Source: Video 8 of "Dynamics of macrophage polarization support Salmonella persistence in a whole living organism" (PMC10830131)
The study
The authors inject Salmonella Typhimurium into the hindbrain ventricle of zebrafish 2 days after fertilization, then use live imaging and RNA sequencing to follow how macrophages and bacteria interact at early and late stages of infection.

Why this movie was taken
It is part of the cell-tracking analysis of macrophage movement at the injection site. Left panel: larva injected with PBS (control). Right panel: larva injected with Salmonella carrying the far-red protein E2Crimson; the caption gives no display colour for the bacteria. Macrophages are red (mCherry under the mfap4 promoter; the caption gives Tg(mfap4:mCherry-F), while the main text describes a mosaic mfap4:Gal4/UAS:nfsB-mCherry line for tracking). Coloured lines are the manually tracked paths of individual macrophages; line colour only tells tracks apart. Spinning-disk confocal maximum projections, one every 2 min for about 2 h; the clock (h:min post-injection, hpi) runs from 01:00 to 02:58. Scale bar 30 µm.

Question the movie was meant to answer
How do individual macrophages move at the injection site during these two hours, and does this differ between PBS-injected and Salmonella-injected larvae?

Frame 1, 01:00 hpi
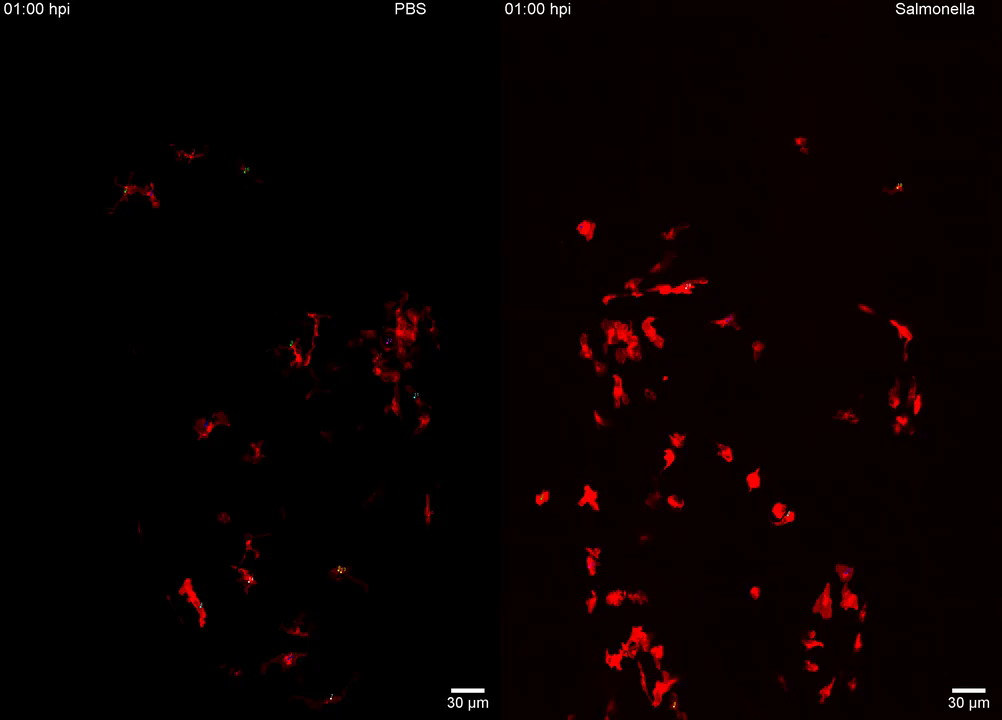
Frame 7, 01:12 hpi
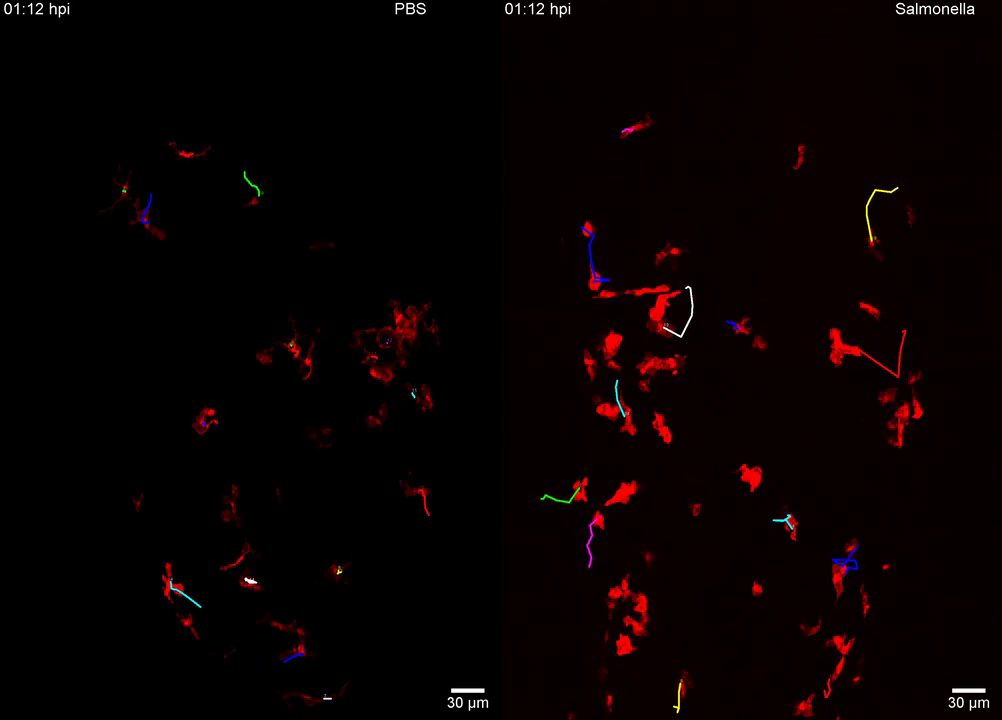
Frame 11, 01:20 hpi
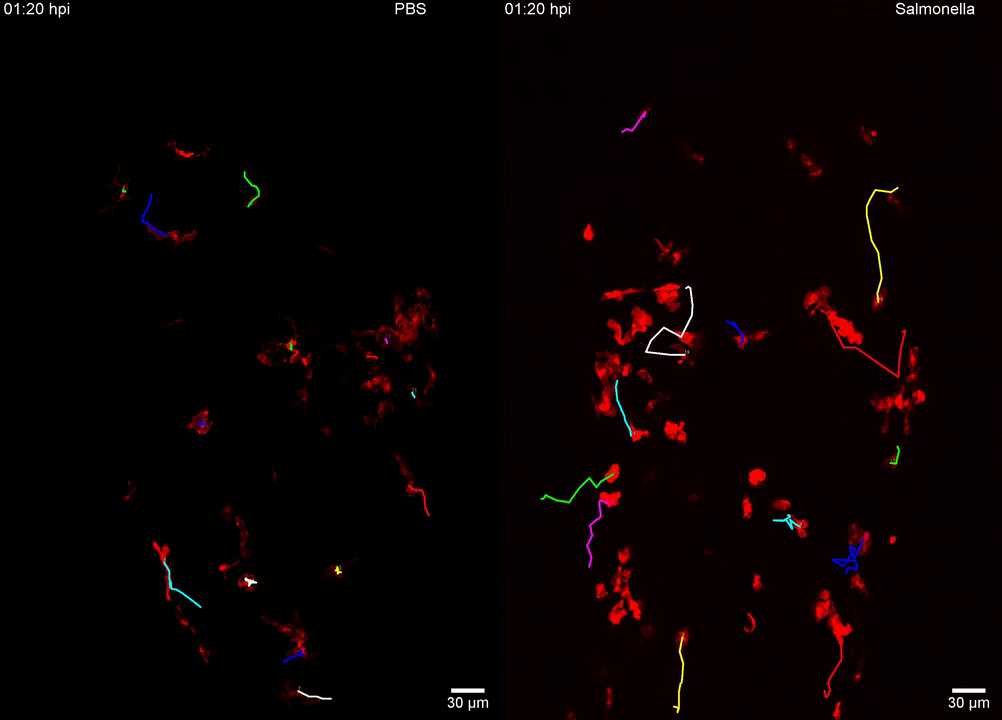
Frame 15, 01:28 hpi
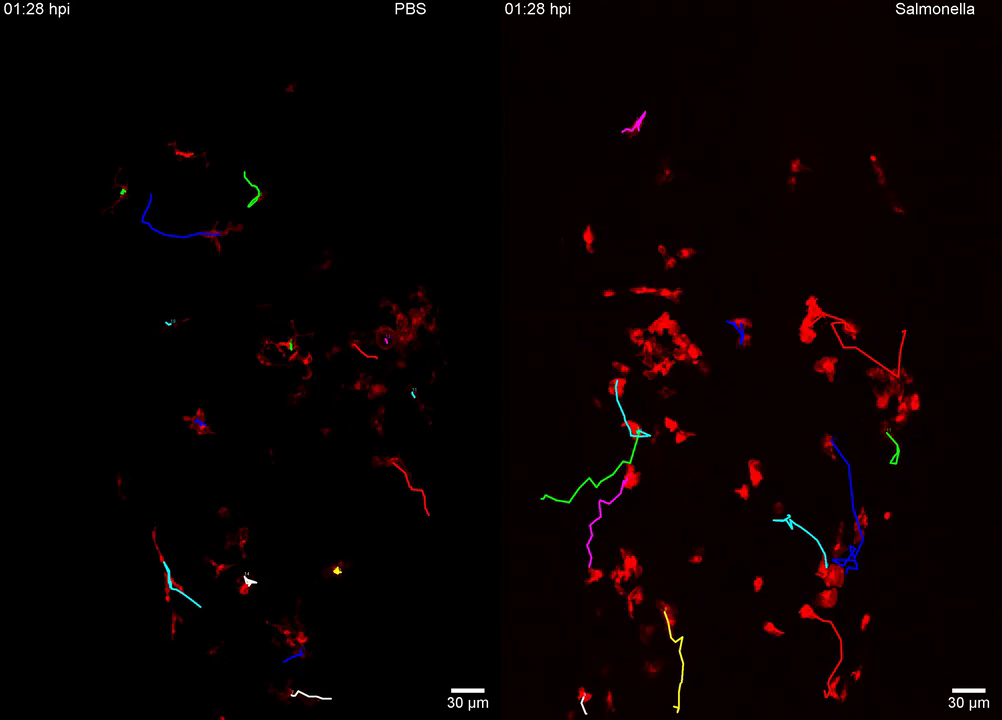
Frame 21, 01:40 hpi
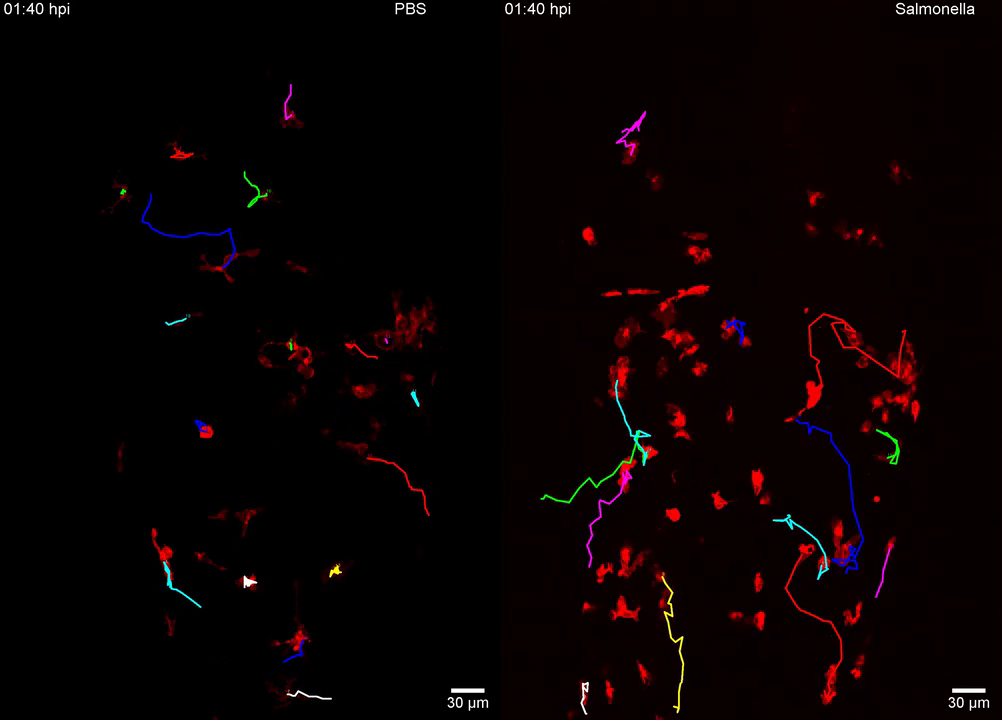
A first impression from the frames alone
Successive macrophages visit one small site over two hours. Seen: one compact tracked cell jitters at this site from 01:00 to about 01:20, then leaves. A second tracked cell climbs from the far end and reaches it by about 02:14-02:22, staying near until its track ends after 02:46. A third, coming from the flank, turns and runs about 60 µm almost straight there by 02:22, then remains within a short distance to 02:58. The notes stressed a moving gathering point; this site appears to keep drawing visitors. Inference: a durable local source (trapped bacteria, a dead cell, damaged tissue or a sessile macrophage hidden by depth) or an adhesive or anatomical stopping point could explain the revisits.

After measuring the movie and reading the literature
Crossing paths, not a shown macrophage gathering point
In a Salmonella-injected zebrafish larva, 3 of 18 tracked macrophages pass within about 10 µm of one spot, but two of them cross it in a few minutes, and tests that keep cells within the occupied tissue make such meetings ordinary; a hidden attractant remains untested.

The channels that could reveal a cause (bacteria, depth, cell death, tissue landmarks) are not displayed, so only the pattern of visits can be judged.

The crossings are there. Of 18 tracks in one infected larva, 3 come within 10 µm of the spot and the next nearest stays 58 µm away. The cyan cell jitters there from 01:00 and leaves about 01:20. The red cell comes up from the lower edge, pauses some 30 µm short, and crosses between 02:08 and 02:12. The green cell comes from the flank and runs almost straight there at about 02:24.

The lasting gathering is weaker. Only 1 of 3 dwells at the spot. Red then stands 15-30 µm away and green ends 34 µm away. Green's last position is on an elongated macrophage that was already there; after frame 49 only one cell can be seen, so its final 20 minutes may be a label swap, a contact or an overlap.

My first occupancy count was wrong because track lines hid cells. A corrected mask recovers 94% of frames in which I saw a cell, against 59% before, and gives 23 of 60 frames and 4 visits. Of active sites in the panel, 23% have as many visits, and 52% of equally occupied ones.

I also redid the chance test with cleaner tracks. Rotating tracks within occupied tissue gives a three-track meeting somewhere in 70-97% of runs, and shifting them by up to 40 µm in 82-99%. Against this reading, free rotation yields fewer meetings (30-56%), and the observed number of meeting places is rare there (1.5-4%). Confinement to tissue removes that rarity, but the tissue outline comes from the same cells. The exact spot has three visitors in only 0.5-8.5% of shift runs, though it was chosen for having them. Shared routes therefore remain a serious rival.

In Video 1, visits follow early bacterial signal only weakly (0.08; occupancy 0.21), in another larva. Video 9 shows short tracks and no obvious meeting. Neither tests this spot.

The paper reports speed and long-distance movement and re-centres all tracks; I found no revisit analysis. Neutrophil swarms around a pioneer cell are the nearest known case (PMC8298094), but those grow and persist.

I put chance crossing in crowded tissue at about 70%. The durable local source is not supported, and not excluded.

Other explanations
(1) Shared route or anatomical boundary channelling cells: about 15%. For: meeting locations exceed free rotation (P 0.015-0.04) and become ordinary once tracks are kept in tissue (P 0.16-0.20). Against: the three arrive and leave in different directions; no landmark channel. (2) Durable local attractant (bacteria, dead cell, damage): about 7%. For: nearly straight green approach; low site-specific probability in the shift test (0.5-8.5%, post hoc); another untracked cell at frames 24-25. Against: two of three visitors stop 15-34 µm away; visits match half of equally occupied sites. In Video 1, entries correlate only weakly with early bacterial signal (Spearman 0.08, P 0.015; occupancy 0.21, P 2e-10): weak but not zero, overlapping sampling discs, a different larva, and cells overlying bacteria make it indirect. (3) Green cell drawn to, or swapped with, the elongated neighbour: about 8%; overlap in projection gives the same picture. Different depths in the maximum projection remain untested. No splice or jump in frame differences.

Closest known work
PMC8298094 (opened, passages) is nearest: zebrafish neutrophil swarms build around one rounded pioneer cell. Same: successive arrivals at a focal place. Differs: neutrophils, tail injury, cells accumulate; here macrophages pass and no growing cluster is seen. PMC4819607 (opened, passages): macrophages migrate to dying infected macrophages in mycobacterial granulomas; there the cause is tested, here it is not. PMC10830131 (opened): same movie, recruitment and speed only. PMC7372224 and PMC12830592: abstracts only, neutrophil swarming from a damage core, and cell death in Salmonella-infected zebrafish. Nothing is left as new with support.

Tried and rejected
A check printed nothing. A check used a wrong start for the green track. Checks used loose line masks with pixels of neighbouring lines (5-7 clusters, above the 95th percentile of free rotation for 2 of 3 radii; meeting locations above it for all 3); replaced by a check, which finds 2, 3 and 6 clusters. The cell mask of a check hid cells under lines, so its 15 occupied frames, 8 entries and its comparisons are withdrawn in favour of a check. The PBS comparison (median 2 entries, max 9, against 3 and 14) used that same mask and a dimmer, sparser panel, so it is not used as a control; the PBS tracks were not put through the meeting test.

